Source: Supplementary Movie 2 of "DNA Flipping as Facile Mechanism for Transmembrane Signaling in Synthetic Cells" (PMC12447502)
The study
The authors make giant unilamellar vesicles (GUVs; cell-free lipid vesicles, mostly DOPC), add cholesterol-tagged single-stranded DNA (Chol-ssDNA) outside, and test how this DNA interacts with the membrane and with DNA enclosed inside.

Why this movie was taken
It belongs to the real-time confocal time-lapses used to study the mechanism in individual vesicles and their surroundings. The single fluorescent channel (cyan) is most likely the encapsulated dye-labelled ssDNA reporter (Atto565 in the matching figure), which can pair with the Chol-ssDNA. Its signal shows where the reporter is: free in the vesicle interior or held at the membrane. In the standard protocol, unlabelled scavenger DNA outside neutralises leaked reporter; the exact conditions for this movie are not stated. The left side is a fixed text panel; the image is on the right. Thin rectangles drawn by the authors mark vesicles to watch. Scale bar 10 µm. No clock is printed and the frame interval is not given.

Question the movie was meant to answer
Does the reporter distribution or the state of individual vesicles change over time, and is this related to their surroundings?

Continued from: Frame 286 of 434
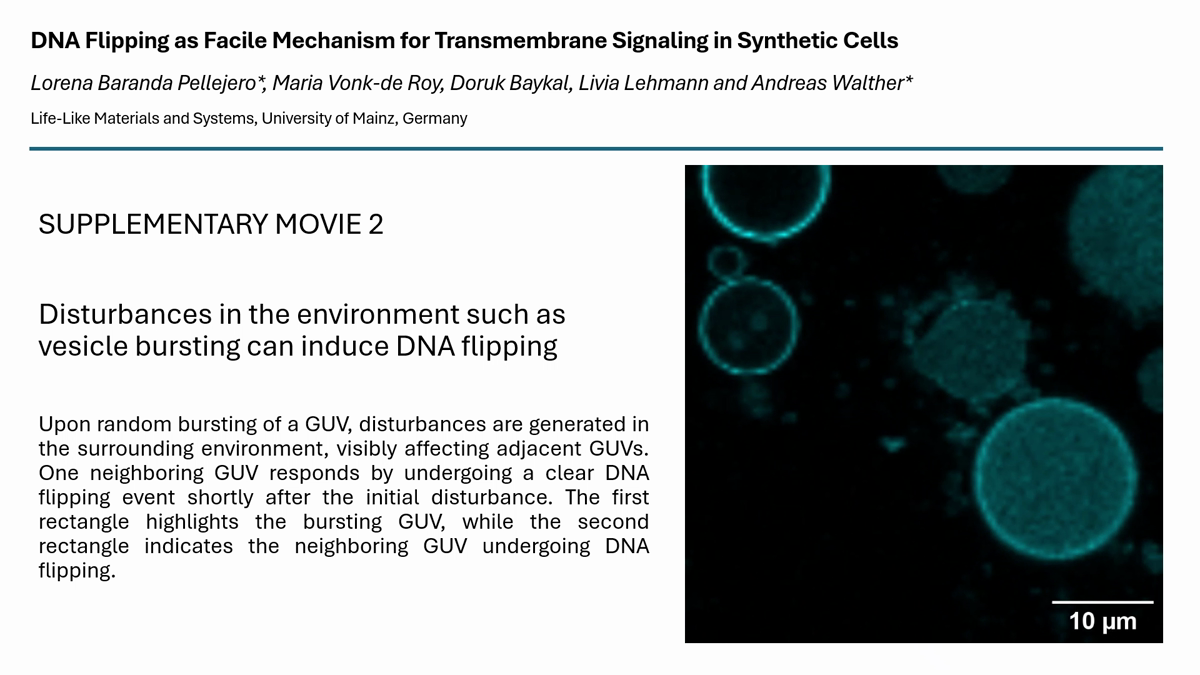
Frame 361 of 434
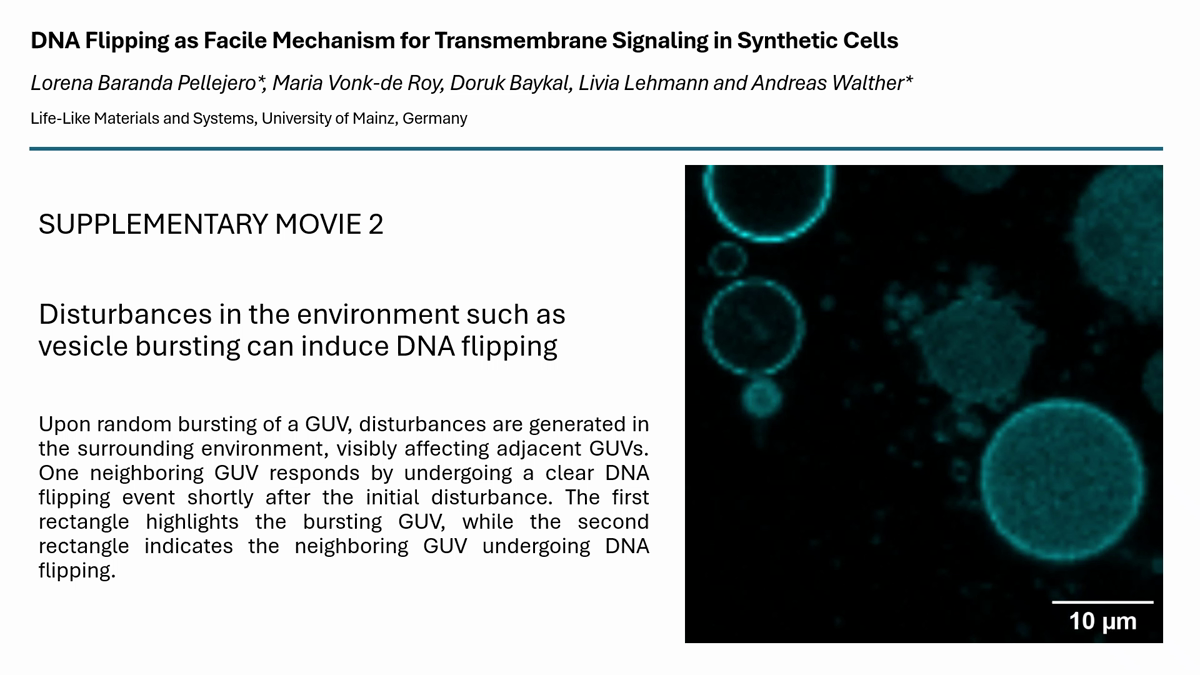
The flipping vesicle keeps its partly switched state: the rim stays continuous without strengthening clearly, the lumen still holds plenty of reporter, and the outline stays round. Early in the interval the small filled vesicle loses its blunt point and becomes nearly round, then, in the last new image, takes on a faceted outline with debris at several corners. This reversal supports a flexible, sealed bilayer deformed by adhering material rather than permanently damaged; it retains its reporter and still lacks a continuous rim.

Some debris beside the flipping vesicle resolves into a ring about 2 µm wide, so burst membrane has possibly resealed into a tiny vesicle. Inside the nearby rim-labelled vesicle, shifting patches persist until the last new image, where two of them line up with a faint streak between. One image cannot separate a tubule from neighbouring enclosed vesicles, so I still favour the latter. The distant vesicle shows a rounded, slightly darker zone about 4 µm wide in its lumen, perhaps an internal vesicle that excludes reporter.

From frame 305 even loose debris stops moving, so the movie is holding its last image, and the later stillness says nothing about whether capture has ended.

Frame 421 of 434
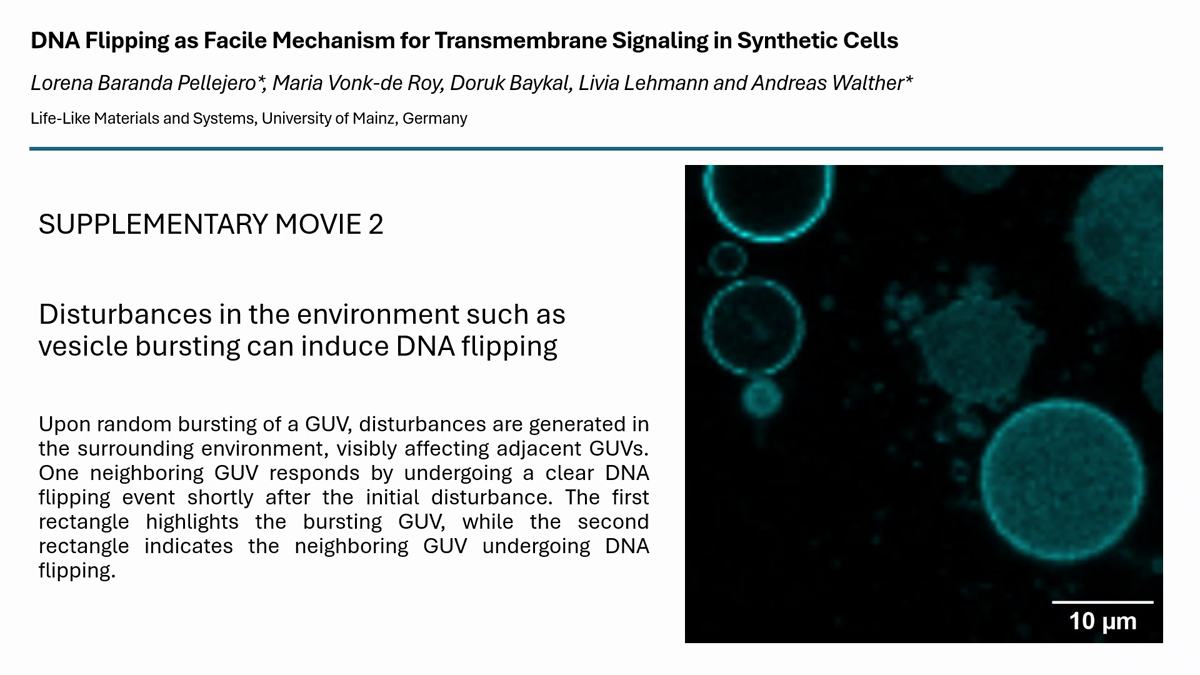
The vesicles show no new behaviour: even the loose debris, which wandered by Brownian motion earlier, stays exactly in place, so this is still the held image and carries no information about whether capture continued.

The last state recorded is therefore a partial switch. The flipping vesicle has a continuous reporter rim around a lumen that is still well filled, whereas the two rim-labelled vesicles that were switched from the start have dark lumens. It has probably admitted too little Chol-ssDNA to bind all its reporter, or had not finished when recording stopped. Its capture began at the side where reporter leaked out, which points to a transient pore as the way in. That pore opened after the neighbour burst, but well after the first haze had cleared and away from the debris, so the burst may have stressed the membrane or the vesicle may have opened on its own; one burst and one responder cannot decide. The debris-covered small vesicle never formed a continuous rim, so nearness to the burst was not sufficient.

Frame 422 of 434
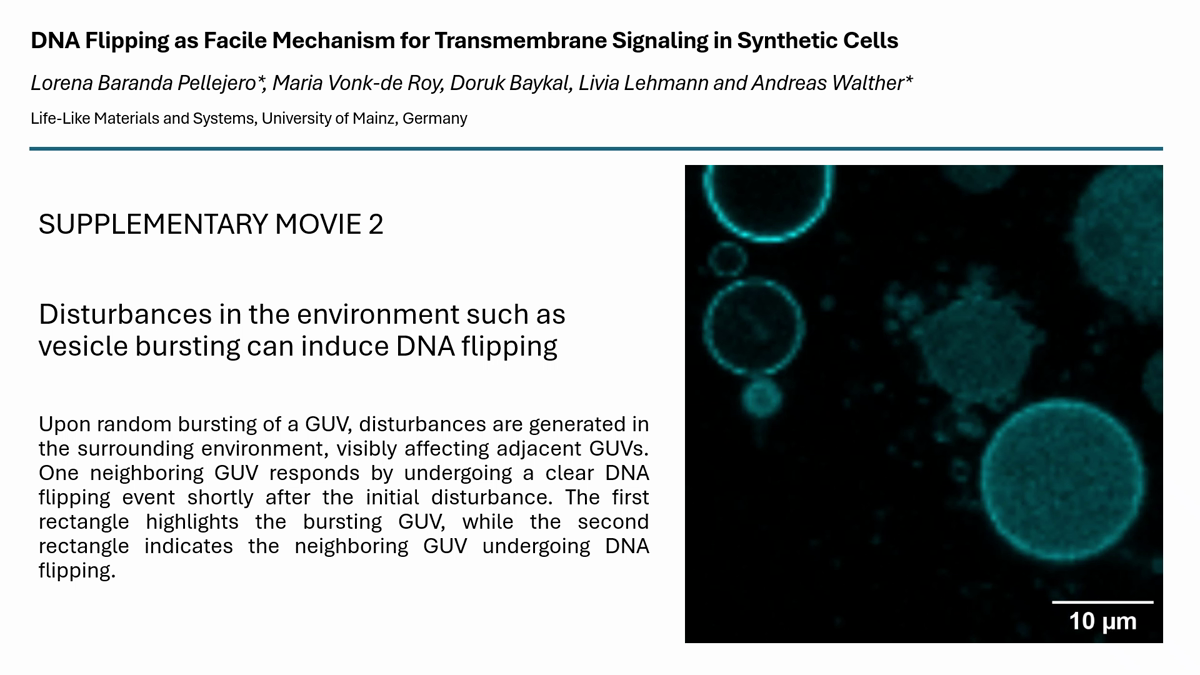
The vesicles show no change: the flipping vesicle keeps the same reporter rim around its filled lumen, and even the fine debris stays in place, as expected for the held image. This single step therefore cannot show whether more Chol-ssDNA entered or whether reporter capture had ended, and the partial switch remains the last state the movie supports.

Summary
These synthetic cells keep reporter ssDNA inside a lipid bilayer and Chol-ssDNA outside. When Chol-ssDNA reaches the inner leaflet, it can pair with reporter and hold it at the membrane, moving signal from lumen to rim. At frame 1, filled vesicles with free reporter sit beside two rim-labelled vesicles, one with a dark and one with a dim lumen, probably already flipped. One filled vesicle bursts between frames 17 and 20. Its free reporter disperses, while labelled membrane debris persists and a smaller filled vesicle appears at the edge of its footprint. The bright neighbour is unchanged until frame 58. At 62 it leaks: a haze of reporter appears outside one side, the vesicle narrows by about 2%, and a rim starts on that side. The rim is continuous by about 126, pauses until 195, then brightens again from another side until about 250. From frame 58 to 305 the lumen dims by about 44%, against 24–28% in the other filled vesicles, so capture and leakage exceed bleaching, but the switch is only partial. From frame 305 the image is held. No clock is shown, so real rates are unknown.

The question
The movie answers partly. It clearly shows individual vesicles changing state: one bursts (17–20), and its neighbour opens briefly (62) and gains a rim (1, 47 versus 126, 180, 286). Rim onset at the leaking side supports entry through a transient pore. The link to surroundings is only suggestive. The leak follows the burst after a delay, on the side away from the debris, and it is one event without an undisturbed control, so flow, swelling or spontaneous opening remain possible. The distant vesicle forms no rim and the debris-covered small one only patchy label, so proximity alone does not predict flipping. The movie also cannot show which leaflet holds the reporter, or whether capture continued after frame 305. Reporter freed by the burst gave the neighbour no rim, which argues against capture outside.

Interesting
1. The responder switches in steps, each starting on one side (62, about 96, 198). In two other movies of the study a flipping vesicle nearly empties its lumen, in one within tens of seconds of the rim starting along one arc, and no reporter haze was visible. Here short-lived pores may each admit a little Chol-ssDNA. I am confident of the first leak, less of the later ones, since focus may have shifted at 198. Use fast 3D imaging with labelled Chol-ssDNA and vary osmotic pressure; an outside quencher or nuclease would identify the leaflet.

2. The small filled vesicle deforms under debris but stays filled without a continuous rim (47–305). It may be a resealed remnant of the parent, and adhesion or strain may not suffice for flipping. Sealing is fairly sure, its origin and its patchy edge label uncertain. Add a membrane dye, and pull on intact vesicles by micropipette.

3. A rim-labelled vesicle contains shifting patches, with a streak in the last image only (286, 305). Small trapped vesicles are the simplest reading; inward tubules, favoured by unequal DNA between leaflets, are possible but confidence is low. Image membrane dye in 3D, comparing vesicles with and without Chol-ssDNA.

